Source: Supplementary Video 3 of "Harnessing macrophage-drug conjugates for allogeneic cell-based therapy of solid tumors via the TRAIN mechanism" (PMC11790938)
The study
The authors load macrophages with human heavy chain ferritin (HFt), an iron-binding protein that forms a hollow cage able to carry drugs. They study how macrophages take HFt up, what happens to it when they are cultured with cancer cells, and whether such macrophages could be used against solid tumors.

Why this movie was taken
It is one of three similar live confocal recordings of co-cultures. Mouse bone marrow-derived macrophages (BMDM) were loaded with HFt carrying the green dye FITC, so green reports labelled ferritin. EMT6 mouse mammary cancer cells carry a red CellTrace dye, which marks them as cancer cells. Single panel, both colours overlaid; no drug or inhibitor is mentioned. The printed clock (hours:minutes:seconds.milliseconds) runs from 0 to about 4 min 59 s over 117 frames, about 2.6 s apart if evenly spaced. Scale bar 10 µm. How long the cells were together before filming is not stated.

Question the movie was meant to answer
Where is the labelled ferritin in the two cell types, and does its distribution change over minutes while they are together?

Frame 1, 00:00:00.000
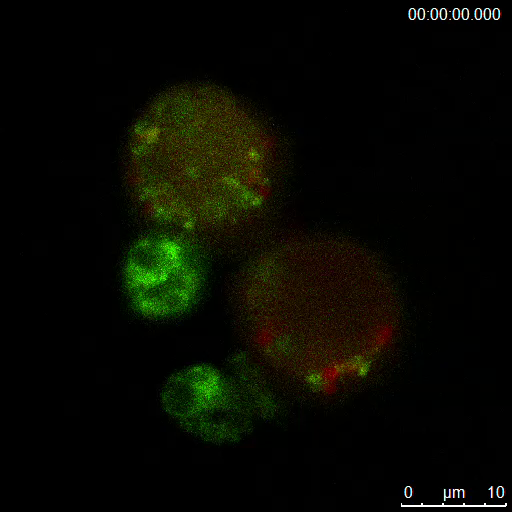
Two ferritin-loaded macrophages sit against two larger EMT6 cancer cells, and ferritin label is already present in both cell types. In other work, H-ferritin enters human cells through transferrin receptor 1 (PMC6408514) and some mouse cells through TIM-2, passing through endosomes into lysosomes (PMC3158792). Macrophages can hand other cargo, such as siRNA lipoplexes, to cancer cells in co-culture (PMC6839649). The recording asks whether label moves between or within these cells over five minutes.

The macrophages, about 7–10 µm across, hold the densest FITC-HFt. It fills the cell body unevenly, with dense patches around darker areas that are probably nucleus or large vacuoles. The lower macrophage extends a weakly labelled lobe to the edge of its cancer neighbour.

The cancer cells, rounded and about 15 µm across, carry CellTrace both diffusely and in peripheral clumps. The upper one contains many ferritin-positive spots near its margin, some beside the upper macrophage; the lower one has a few, clustered beside CellTrace-rich bodies. These are probably endosomes or lysosomes filled before filming, but one frame cannot separate transfer through contact from uptake of released ferritin or free FITC. Both cells also have diffuse FITC-channel signal, about three times stronger in the upper cell although its CellTrace is only about 1.6 times stronger. CellTrace bleed-through alone would not give that difference; autofluorescence or FITC spread through the cell could.

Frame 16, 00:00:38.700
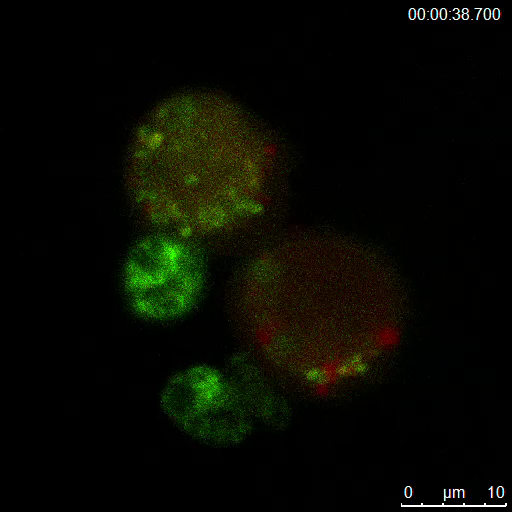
The upper cancer cell shifts about 0.6 µm toward its macrophage, carrying its ferritin-positive spots with it. The spot at the contact reaches the macrophage's edge mostly through this whole-cell movement, so its approach is not evidence of ferritin crossing. Cell settling, cortical tension or stage drift could cause the shift, though the neighbouring macrophage barely moves, making drift of the whole field unlikely.

Within the cancer cells, most spots keep their arrangement, with only small local rearrangements. This suits endosomes or lysosomes that are confined or jiggling rather than making long microtubule-driven runs. In the lower cell, one CellTrace-rich body separates slightly from its partner, while the neighbouring ferritin spots stay clustered. A spot on the upper cell's flank fades after about 0:28, and the lower macrophage's dense ferritin patch dims by 0:13 and recovers by 0:38; both probably reflect movement through the focal plane.

The upper macrophage keeps its dense ferritin pattern, and the lower one's weak lobe reaches about 1 µm farther along its cancer neighbour. That could be a small protrusion or a change in focus; no label visibly passes between cells.

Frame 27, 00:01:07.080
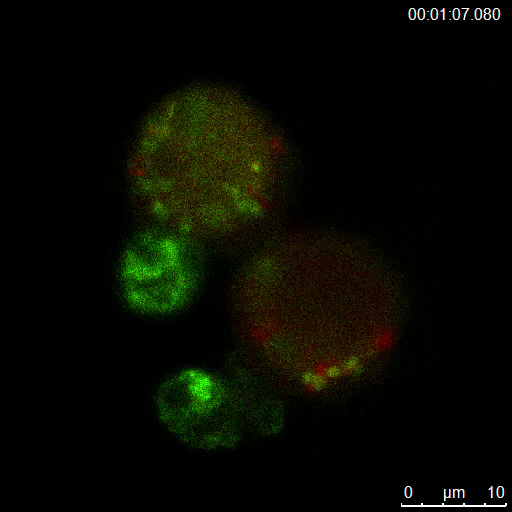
The lower macrophage again shows its ferritin mostly as a compact, bright patch beside a rounded dark region, probably its nucleus, as it did at the start but more brightly. The patch intensifies between about 44 and 52 s, then holds, while the upper part of the lobe dims. Ferritin-filled endosomes or lysosomes may be gathering beside the nucleus, where dynein commonly collects them. But the dark region also becomes better outlined, so the cell may simply have tilted or changed height in the confocal slice. Brightening alone does not mean more ferritin, and the lobe's earlier advance does not continue.

The upper cancer cell changes its visible spots around 52–57 s: a central one fades, while the flank spot away from the macrophage that faded earlier returns in the same place. Such a return favours slight cell rotation or focal change over a vesicle moving in. In the lower cancer cell, ferritin spots spread into a short beaded row beneath the cortex.

The contact spot and upper macrophage shift together, the spot staying on the cancer-cell side; no transfer is visible.

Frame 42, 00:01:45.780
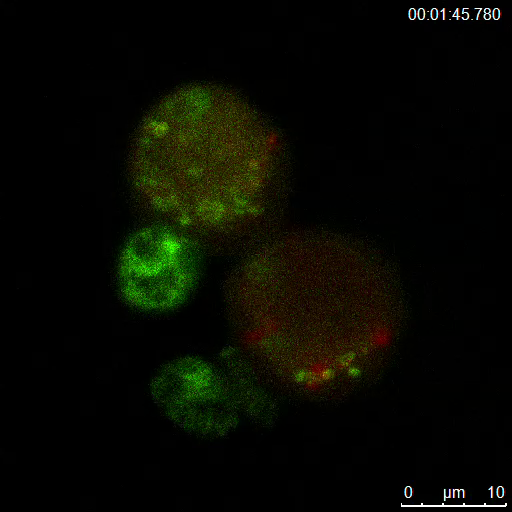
The lower macrophage loses its compact ferritin patch, weakening the idea of sustained gathering beside the nucleus. Between about 1:12 and 1:28 the patch dims and becomes more diffuse, while the cell body shifts roughly 1 µm toward the upper macrophage and its dark, probably nuclear, region becomes less distinct. The cell most likely rolled or changed height in the slice, though vesicle dispersal could contribute. The upper macrophage stays bright, so bleaching or whole-field defocus is unlikely. The lobe's outer end fades as a small weakly labelled tip appears beside the lower cancer cell and persists, perhaps a protrusion.

In that cancer cell, the end of the beaded row resolves into two spots about 1 µm apart by 1:33–1:38; two neighbouring endosomes probably separated, although fission is possible. Its diffuse FITC-channel signal has also crept up by about 15% since the start while its CellTrace holds steady. Label spreading into the cell, FITC brightening on leaving acidic compartments, or rising autofluorescence could each do this.

The upper cancer cell loses its flank spot late as a broad ferritin patch emerges at its pole away from the macrophage and a CellTrace clump fades, favouring rotation or focal change over new uptake. The contact spot stays inside it; no transfer is visible.

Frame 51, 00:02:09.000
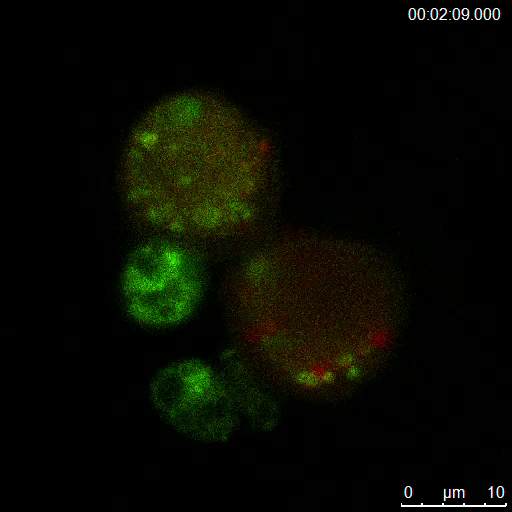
The upper cancer cell and upper macrophage move together, each by about 1.3 µm toward the lower macrophage, mostly after 1:53. The lower pair stays nearly still, so stage drift is unlikely; the upper cells probably adhere or push on each other as they settle. They do not move as one rigid unit: the cancer cell slips sideways along the macrophage, carrying its contact spot with it. That spot stays inside the cancer cell despite the sliding, which argues against it being caught in a bridge between the cells.

The lower macrophage regains its bright ferritin patch beside a sharply outlined, probably nuclear, dark region by about 1:58. Disappearance and return of both together strengthens the explanation of rocking through the confocal slice over vesicle gathering and dispersal.

In the lower cancer cell, the beaded ferritin spots largely hold position. A faint patch facing the upper macrophage becomes clearer, but a dark gap separates the cells there, so focal change is likelier than transfer.

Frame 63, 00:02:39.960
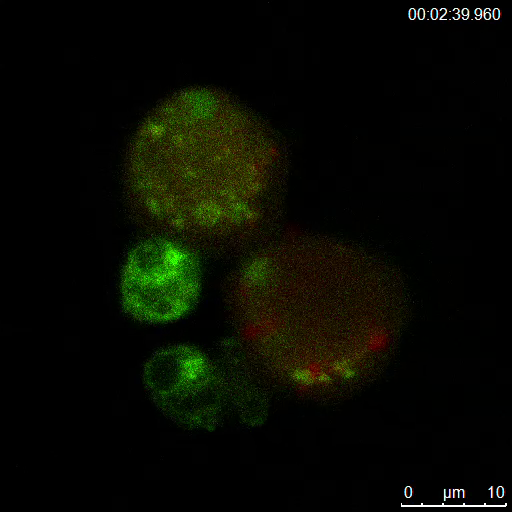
The lower macrophage glides about 1.5 µm toward the upper macrophage at a fairly steady pace, narrowing their gap from roughly 3.5 to 2.3 µm. Its ferritin patch, dark probably nuclear region and weak lobe travel together, which suggests whole-cell displacement. Crawling, pulling through an attachment or passive settling could each do this. The patch now persists through the move, consistent with a stable cluster of endosomes or lysosomes beside the nucleus, whose visibility depends on the slice.

The upper cancer cell turns by several degrees and shifts away from its former side, mostly after 2:29. Its far-side ferritin patch moves about 1.5 µm, while spots near the macrophage move much less. This directly supports the earlier suggestion of rotation; the spots are largely carried with the cell.

The lower cancer cell stays nearly still as its beaded ferritin spots draw slightly closer together, probably by local vesicle movement. Its patch facing the upper macrophage looks clearer, but the dark gap remains, so no vesicle-sized transfer is visible. Its diffuse FITC-channel signal is now about 30% above the start, and the upper cell's has risen by about 10%, with CellTrace flat or slightly lower in both. A gain in one channel alone is not what a shift in focus would produce, so the cancer-cell interiors are slowly brightening in the FITC channel.

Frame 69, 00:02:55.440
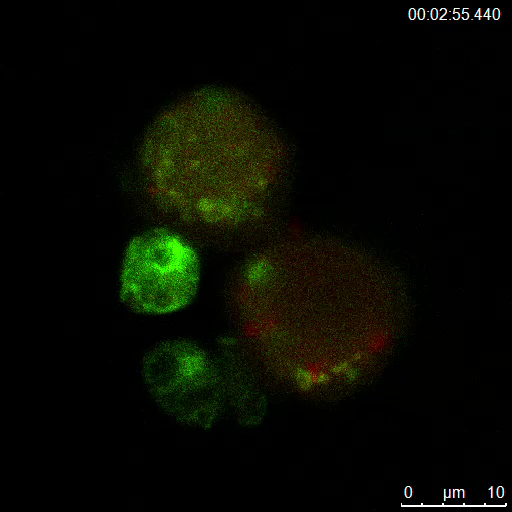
The upper cancer cell rolls or moves toward its cap in the slice, and this changes which ferritin compartments are seen. Its section shrinks and its outline shifts by about 1 µm away from its former side, the far-side ferritin patch fades, and a CellTrace clump appears on one flank as another weakens opposite. Near the macrophage, two broad ferritin patches close into an almost continuous cluster from about 2:50. Endosomes or lysosomes may be docking there, but the change of level could simply overlap them. The contact spot, clearest around 2:47, fades by the end without visibly crossing into the macrophage.

The upper macrophage follows that cancer cell by nearly 1 µm while its ferritin patch brightens and wraps around a smaller dark area, probably a vacuole or the edge of the nucleus. Rolling or a height change explains this more simply than new uptake. The lower macrophage follows less and dims slightly, so the gap between macrophages stops narrowing.

In the nearly stationary lower cancer cell, beaded ferritin spots spread farther along the cortex, suggesting local vesicle movement. Its isolated patch becomes more compact and brighter, still across a dark gap. As it brightens in step with the changes above, all four cells may be moving through the slice together.

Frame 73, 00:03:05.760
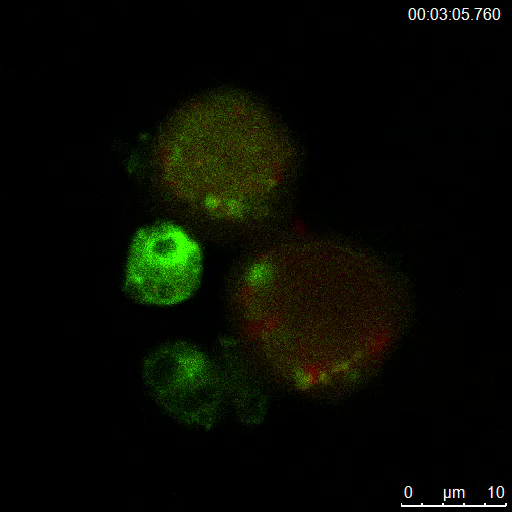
The upper cancer cell keeps rolling or changing height, and this separates its apparent ferritin cluster into two round patches about 2 µm apart, centre to centre, from roughly 3:00. That weakens the docking suggestion: distinct endosomes or lysosomes probably only overlapped in the slice. The cell shifts another 1 µm or so from its former side, where its ferritin spots fade.

Beyond that retreating side, a small, weakly ferritin-positive body without obvious CellTrace becomes clearer from about 2:58. It may be a macrophage fragment, process or extracellular debris entering the slice; release from the cancer cell is not visible.

The upper macrophage travels about 0.8 µm alongside this cancer cell, and its ferritin closes around a sharper, roughly 2 µm dark area. The full ring favours a vacuole with ferritin vesicles packed around it, though the tip of the nucleus remains possible. The lower macrophage stays put, so the gap between them reopens.

The lower cancer cell keeps its beaded row nearly in place while its facing patch reaches its brightest so far, still across a dark gap. Its rise matches the upper cells' changes, as expected if one movement brings several levels into the slice; no transfer is visible.

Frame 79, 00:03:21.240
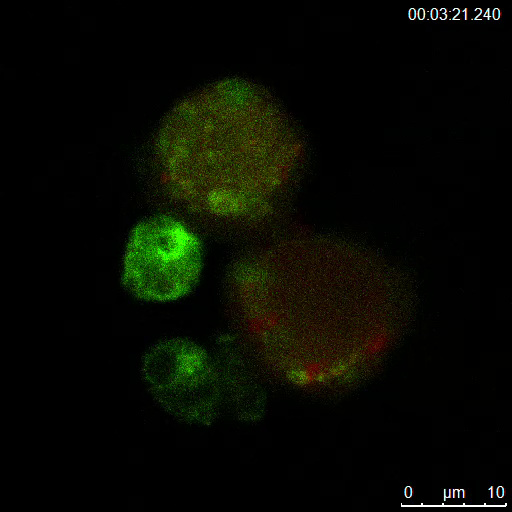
The upper cancer cell keeps rolling or changing height, bringing a different set of its ferritin compartments into the slice. From about 3:13 the broad ferritin patch at the pole away from the macrophage re-emerges, and by 3:18 small spots dot the previously even interior. Its two round patches also blend into one oval cluster. These changes coincide with growth of the cell's section by about 1 µm at the far pole, while its macrophage-side edge stays in place. Compartments coming back into a larger section explain them better than rapid uptake or fusion, though vesicle movement may contribute. The small body outside this cell fades by about 3:16 without visibly joining it.

The upper macrophage stays against the cancer cell. Its ferritin ring dims as the dark area shrinks, as expected if the slice now crosses nearer the edge of a vacuole or nucleus.

In the lower cancer cell, the facing patch grows diffuse and dims while the beaded row persists. Movement out of the slice fits, since it fades as the upper cell's section grows; vesicle movement is also possible. No label visibly crosses the dark gap, and loss in one slice does not show export.

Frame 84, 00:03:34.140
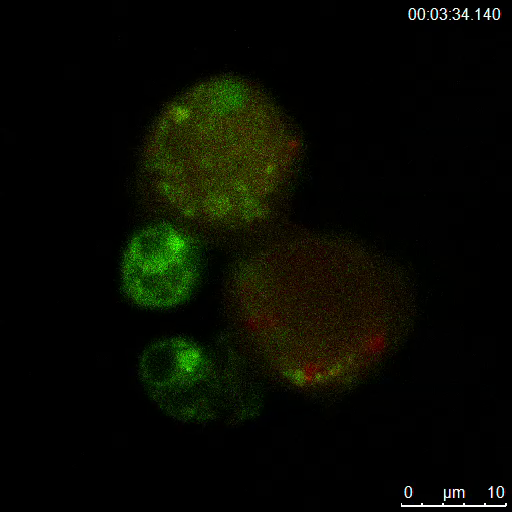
The upper macrophage reveals a different internal level as it rolls or changes height. Its small ferritin ring fills in by about 3:24, then a larger dark area, nearly 3 µm across, opens beside it from 3:26. A ferritin-rich band separates this from a fainter dark area in the other half of the cell. These are probably the nucleus and one or more vacuoles, excluding label between packed endosomes or lysosomes. The macrophage also dims and moves about 0.7 µm toward the lower macrophage, with the upper cancer cell shifting the same way by a little less, so the dimming need not mean ferritin loss.

That cancer cell's oval ferritin cluster breaks into dimmer patches, while a compact spot brightens on its macrophage-side flank from 3:26 and the far-pole patch becomes rounder, close to 3 µm wide. Continued rotation or height change fits these simultaneous changes, again arguing against lasting fusion. Its diffuse FITC-channel signal is now about 17% above the start although CellTrace is slightly lower, so the interior keeps gaining signal beneath these optical changes.

The lower macrophage's perinuclear patch sharpens as its small tip beside the lower cancer cell fades. In that cancer cell, the facing patch fades further, but the beaded row persists. No vesicle-sized transfer is visible.

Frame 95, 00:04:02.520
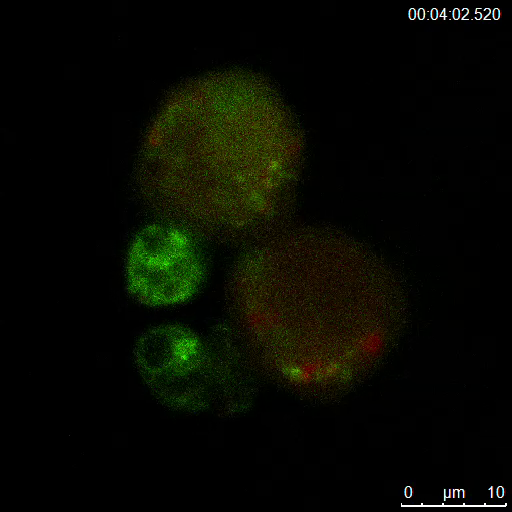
The upper cancer cell keeps turning or moving through the slice, and its ferritin compartments leave view in a graded order. The small spots along the macrophage-side half and outer flank fade mostly between 3:39 and 3:52, and the far-pole patch blurs into diffuse signal. Meanwhile a CellTrace clump appears on the outer flank from about 3:44, while the clump on the opposite flank weakens. Several ferritin spots remain on that opposite flank. The macrophage-side and outer parts of the interior also darken in both ferritin and CellTrace, as expected from a change of level; export of ferritin would not remove CellTrace. Neither macrophage visibly gains label.

The lower macrophage moves about 1.1 µm toward the upper one, carrying its perinuclear patch and dark region together and narrowing their gap to less than 2 µm. Crawling or passive settling could do this. The upper macrophage keeps its ferritin-rich band and upper dark area, so its vesicles seem packed around stable structures when its level in the slice holds.

In the lower cancer cell, the beaded row loosens and partly dims, leaving one compact end spot, probably through local vesicle movement or slight tilting. No transfer is visible.

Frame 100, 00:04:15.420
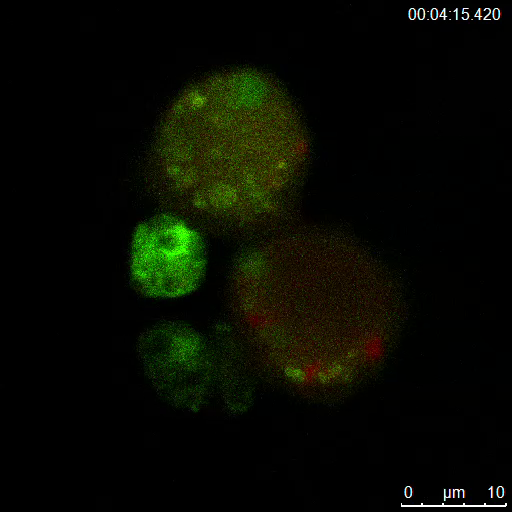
The upper cancer cell reverses its last change of level, bringing much the same ferritin compartments seen at 3:34 back into the slice, so their earlier disappearance was probably not export. From about 4:08 spots return along its macrophage-side half and outer flank, the far-pole patch sharpens, and the darkened interior regains both FITC signal and CellTrace. The outer-flank CellTrace clump fades while the opposite one strengthens, as the cell's outline shifts about 1 µm away from its outer flank.

The upper macrophage moves about 0.8 µm, following this cancer cell, and brightens, and by 4:15 its wide dark area narrows again to a small ferritin-ringed one. This resembles its 3:05 state, favouring a stable vacuole or nucleus with vesicles packed around it, seen at changing levels.

The lower macrophage dims and its nuclear outline blurs, while the lower cancer cell's facing patch reappears across the dark gap and its beaded row resolves again. Such near-synchronous changes suggest a shared cause, perhaps fluid motion or focal drift through cells at different heights. No transfer is visible.

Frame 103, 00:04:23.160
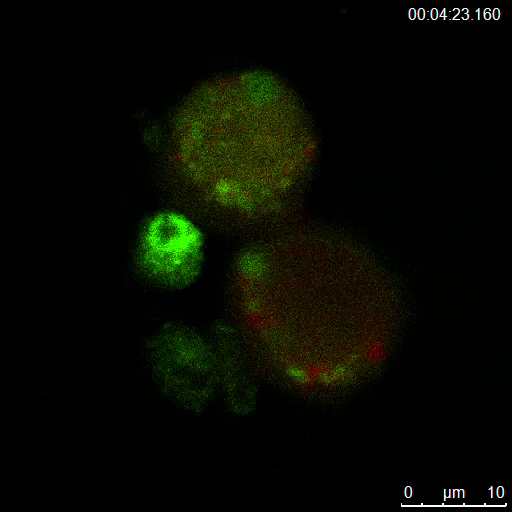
All four cells continue through the slice in step, and the upper pair passes nearer to its caps, so one shared movement probably drives most of these changes. The upper cancer cell now resembles its 3:05–3:21 state, a little after its macrophage did, so some tilting of individual cells remains likely. By 4:18 the upper macrophage closes its ferritin ring around a dark vacuole or nuclear tip. It then narrows by about 1 µm as its far half dims, a smaller section than at 3:05, with vesicles packed around that structure rather than newly gathered there.

The upper cancer cell again shifts about 1 µm from its outer flank. Its ferritin spot there fades, while the macrophage-side cluster becomes brighter and more compact. From 4:20 the small weakly labelled body reappears beyond that flank; its return points to a lasting separate fragment or process, not fresh release.

The lower macrophage dims further, losing its nuclear outline. The lower cancer cell's facing patch becomes rounder and brighter across the dark gap, probably a compartment re-entering focus, while its beaded row persists. No transfer is visible.

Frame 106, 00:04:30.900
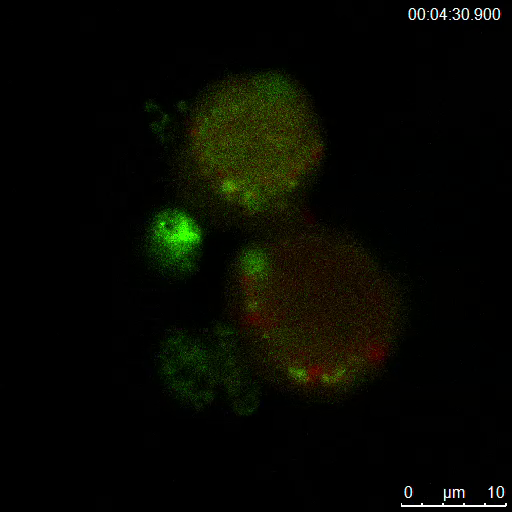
The upper macrophage and upper cancer cell continue through the slice toward their caps. The macrophage's dark area tapers from about 2 µm to under 1 µm as the cell narrows and its far half dims, as expected near the end of a rounded vacuole or nucleus. Ferritin stays densest beside it, probably in packed endosomes or lysosomes; the dimming need not mean loss.

The cancer cell's section also shrinks and its outer-flank spots fade, while the macrophage-side cluster separates into two patches about 2.5 µm apart. This again argues against fusion. Beyond that flank, the weakly labelled body resolves from 4:25 into several bodies roughly 1–2 µm across, correcting the impression of one object; a vesicle-bearing process, blebs or a cell fragment could look like this.

The lower macrophage's section shrinks by about 1 µm from the side away from its cancer neighbour, while its lobe stays beside that neighbour. Its ferritin shows only as a faint mesh around dark spaces, probably vacuoles. This also fits a section nearer the cell's edge, rather than crawling. The lower cancer cell's facing patch brightens, a second small patch appears below it, and the beaded row persists, with no visible transfer.

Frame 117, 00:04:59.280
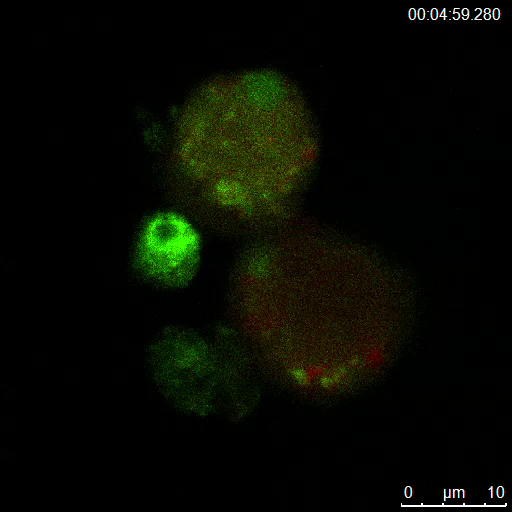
The cells move back from their caps as a group, and the ferritin compartments return in much the combination seen around 4:23. This supports one shared movement through the slice over separate trafficking in each cell. Little changes until about 4:44. By 4:59 the upper macrophage's section widens from about 5 to 6.4 µm, and its ferritin ring reopens around a 2 µm dark area, so its brightening need not mean uptake. The lower macrophage regains only a dim perinuclear patch.

The upper cancer cell's outer flank extends by about 1 µm as ferritin spots reappear there and inside. Its macrophage-side patches blend again, and its far-pole patch sharpens again into a round body about 3 µm wide, probably a large vacuole or vesicle cluster. The small outside bodies blur without visibly joining it.

The lower cancer cell's facing patch fades, but its beaded row persists. No ferritin-positive vesicle visibly crosses between cells over five minutes. Beneath the moving spots, however, the diffuse FITC-channel signal has risen by roughly 25–30% in both cancer cells, mostly before 2:40 in the lower and later in the upper, while CellTrace stayed level or fell slightly. That is a real change in the FITC channel, but it could come from label spreading out of the cells' own compartments, from newly arriving ferritin or free FITC, or from autofluorescence. Slower or out-of-slice exchange cannot be excluded.

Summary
Macrophages loaded with FITC-ferritin hold it densely, probably in endosomes or lysosomes packed around a nucleus or vacuoles. Both CellTrace-labelled cancer cells also contain ferritin from 0:00: the upper cell in many spots, the lower in fewer, mainly in a beaded row beneath its cortex. Much of this was delivered before filming. Other work suggests uptake through transferrin receptor 1 (PMC6408514) or, in mouse cells, TIM-2 (PMC3158792); the route here is unknown.

Two things happen over five minutes. First, the cells shift, turn and change level. The upper cancer cell ends about 4 µm from its starting position, the lower macrophage nearly 4 µm and the upper one about 2.5 µm, while the lower cancer cell stays nearly still. Compartments fade and return, and after about 2:30 they do so in step across the cells: the upper macrophage at 4:15 resembles 3:05, and the whole group at 4:59 resembles 4:23. This favours shared movement through the slice, with some turning of single cells, over rapid uptake, fusion or export. The lower cancer cell's beaded row persists with small local rearrangements.

Second, the diffuse FITC-channel signal inside both cancer cells slowly rises, by roughly 25–30%, while CellTrace stays level or falls slightly. In the lower cell most of the rise comes before 2:40; in the upper cell it comes mostly after 1:45.

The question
The movie answers the question partly. Ferritin label is in both cell types: dense and widespread in macrophages, and in discrete spots and patches over diffuse signal in cancer cells (0:00, 2:09, 4:59). The spots change mainly because the cells move through one slice. No spot visibly crosses a contact, and the lower cancer cell's facing patch remains across a dark gap.

The diffuse signal does change. Focus, drift and CellTrace bleed-through are poor explanations, because one channel rises without the other. Both companion recordings show a larger rise, with cancer-cell interiors starting near black in the FITC channel; one of them seems to show the same four cells, perhaps earlier. The legend describes these recordings as transfer during direct contact, and the rise is compatible with that. It is also compatible with label leaking from the cancer cells' own endosomes, with FITC brightening as it leaves acidic compartments, with uptake of released ferritin or free FITC, or with autofluorescence or stress from imaging. The macrophages' signal varies too much with their level in the slice to show a matching loss. Macrophages alone, unloaded macrophages or separated cells would be needed as controls.

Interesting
1. The diffuse FITC-channel rise is even through the cancer-cell interior, unlike the vesicle-like spots. Label reaching the cytosol would matter for drug delivery, but leaking free dye would look the same. Confidence that the rise is real: high; that it is ferritin: low to moderate. Test with a pH-insensitive dye covalently bound to ferritin, a galectin-3 reporter for leaky endosomes, a viability dye, and cancer cells imaged alone under the same light.

2. The upper cancer cell has a broad, diffuse ferritin patch at its far pole, about 3 µm wide whenever it is in focus (1:45, 3:34, 4:15, 4:59), unlike its compact spots. It could be a macropinosome, vacuole, vesicle cluster or engulfed macrophage fragment. Confidence that it is a distinct kind of compartment: low to moderate. Test with z-stacks, LAMP1 and dextran, plus a macrophage membrane dye.

3. Small ferritin-positive bodies without obvious CellTrace lie outside the upper cancer cell (3:05, 4:59), and similar ones lie there in the companion recording. They could be macrophage fragments, vesicles or processes carrying ferritin, or debris. Their presence is fairly certain, their origin unknown. Membrane-labelled macrophages, annexin V and longer volumetric imaging would help.

4. The upper cancer cell shows more ferritin than the lower, and its macrophage is brighter. Uptake capacity, contact history or donor load could differ, but with two cells and one slice confidence is low. Whole-cell volumes could be compared with transferrin receptor 1 levels, using receptor blockade, transwells and conditioned medium to separate routes.

